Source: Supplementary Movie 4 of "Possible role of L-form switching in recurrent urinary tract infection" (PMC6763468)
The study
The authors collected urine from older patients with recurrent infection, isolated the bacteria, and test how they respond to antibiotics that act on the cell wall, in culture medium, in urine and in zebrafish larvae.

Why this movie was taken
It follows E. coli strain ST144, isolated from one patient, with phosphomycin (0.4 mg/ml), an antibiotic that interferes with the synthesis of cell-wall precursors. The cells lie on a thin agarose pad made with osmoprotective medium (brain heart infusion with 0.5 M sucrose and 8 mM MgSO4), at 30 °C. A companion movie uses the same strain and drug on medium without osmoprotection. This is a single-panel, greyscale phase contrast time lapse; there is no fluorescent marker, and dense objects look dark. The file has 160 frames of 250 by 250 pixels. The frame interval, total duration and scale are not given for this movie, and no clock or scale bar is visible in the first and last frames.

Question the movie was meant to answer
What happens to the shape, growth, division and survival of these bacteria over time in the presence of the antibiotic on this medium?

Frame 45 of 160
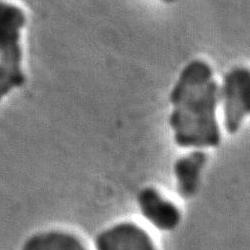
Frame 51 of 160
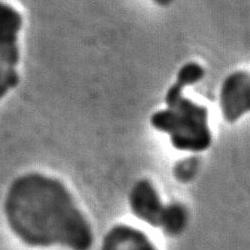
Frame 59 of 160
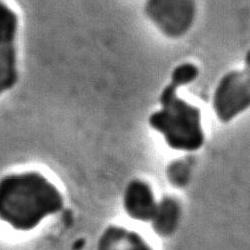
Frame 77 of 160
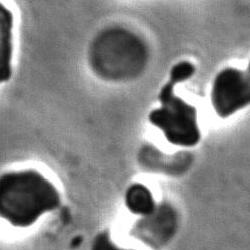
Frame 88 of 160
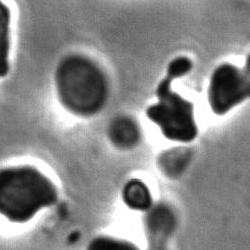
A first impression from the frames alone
Moderately phase-pale cells proliferate, whereas cells that turn very dark stop growing and often disappear. Seen: the beaded neighbour darkens around frames 46 to 51, the pear-shaped neighbour around 55 to 59, the right-edge cell around 64 to 73 and the large cell around 92 to 94. After darkening none clearly enlarges or completes a major division, and the first two are later lost abruptly. The lineage that divides repeatedly stays mid-grey. Inference: darkening with shrinking outline may mark a switch to a condensed, arrested state (water loss, rounding up, or loss of pad adhesion) rather than healthy dense cytoplasm. This reverses the usual reading that dark means alive and pale means dying. The sample is small, and thickness also affects darkness.

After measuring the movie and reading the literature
Some wall-less bacteria darken, stall and later burst
In this one movie five E. coli that had lost their walls darkened and none of them was then seen to divide, with two vanishing much later and leaving faint traces while paler relatives kept growing; but dark cells grow or divide in three of the paper's five other movies examined, so darkness alone does not mark a stopped cell.

Tests that could separate water loss from thickening, or arrest from death (dry-mass imaging, permeability and membrane-potential dyes, many fields), cannot be run on these files. The cause is therefore untested. As a general rule, 'dark means arrested' came out contradicted in 3 of 5 other movies.

Within this movie the events are real. Five of five listed wall-less cells darken and none is later seen to divide. The beaded cell more than doubles its contrast (frames 45-63) as its outline crumples from about 2,900 to 2,060 pixels; the large cell loses about 20% of its area in three frames (90-93). Neighbours change much less and frame brightness is steady, so display or focus is not the cause. Three pale-lineage segments grow with a doubling time near 22 frames. Two of the five dark cells vanish, at least 31 and about 90 frames after darkening, leaving faint traces that suggest rupture; the trace is firm for the pear-shaped cell, weaker for the beaded one.

Several measurements cut against a simple switch. The large cell re-expands 41% and pales. It had stopped enlarging before it darkened strongly. The right-edge cell darkens without shrinking. The compact sphere goes on shrinking while it pales and its summed signal halves. The pear cell is cropped by the edge and sheds a fragment, so its shrinkage is uncertain.

Elsewhere, in Movie 6 two black spheres stay unchanged (one 464 to 438 pixels over 57 frames) among growing pale cells. But in Movie 1 a dark cell grows and the darkest central one pinches off a daughter at frames 68-70. In Movie 3 a dark cell grows 2,104 to 2,694 pixels in eight frames and divides. In Movie 7 a dark cell enlarges 809 to 1,241, perhaps by swelling, while a paler sphere shrinks 1,463 to 1,220.

The best reading is loss of solute and water from an injured cell in sucrose medium, with later rupture in some (about 0.5, inferred). Thickening or rounding up is the main rival (about 0.3). The source passages and Fig. 4 do not mention the events. The nearest paper opened is Wong et al. 2021, where membrane damage condenses and darkens walled E. coli before lysis, though not under ampicillin. What is left as new is a look-alike in five osmoprotected wall-less cells in one field.

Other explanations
1. Rounding up or thickening (less spreading or pad adhesion) at unchanged volume: about 0.3. For: stronger halo, reversal in the large cell, right-edge cell darkening without shrinking, rising summed signal. Against: beaded and large cells crumple instead of rounding; two cells end in traces. May act together with condensation.
2. Focus or display change: under 0.05. Against: neighbours change little, frame median is steady.
3. Regulated dormant state: about 0.05. For: dark cells persist (beaded 31 frames or more, pear about 90). Against: two of five are lost; no regrowth is seen.
4. Neighbour-triggered injury (released toxin or phage): about 0.05. For: four events fall within f45-66, and the large cell is darkest as the beaded cell is lost at f94. Against: the large cell began darkening before that loss; pale cells beside them keep growing. Untested.
The remainder is mixed or unknown causes.

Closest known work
PMC8055701 (Wong 2021, opened), the nearest: E. coli cytoplasm condenses and darkens after membrane damage, linked to turgor loss, viability loss and later lysis. Same: darkening, then loss in phase contrast. Differs: walled cells, kanamycin or ciprofloxacin; no ampicillin-treated cell condensed. Left as new: a look-alike event in a handful of osmoprotected wall-less cells under fosfomycin, cause untested.
PMC7991099 (opened by keyword): E. coli L-form conversion and growth under penicillin in hypertonic medium; the passages returned contain no arrest with darkening.
PMC9603335 (opened by keyword): E. coli L-forms in meropenem, population growth and stationary phase; the passages returned contain no single-cell darkening.
PMC5847170 (abstract only): osmoprotected Gram-positive cells avoid lysis but 'still then die by other mechanisms'.
PMC8692008 (abstract only): L-form growth limited by reactive oxygen species, a possible cause of injury.

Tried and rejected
Display change, duplicated frames and focus shift: rejected. Plain detachment of the lost cells: unlikely because traces remain, less secure for the beaded cell. A first watershed track split the beaded cell; those areas were discarded and re-measured. Summed phase signal as dry mass: rejected, because it rises in the beaded cell, halves in the sphere, and halos saturate. General rule 'dark means arrested': contradicted by Movies 1, 3 and 7. Darkness is not comparable between movies because contrast scaling differs. Some tracks in Movies 1, 3, 6 and 7 jump or are lost; only stretches agreeing with the sheets are used. In Movie 7 the growing dark cell also develops internal vesicles, so its area gain may be swelling rather than healthy growth.

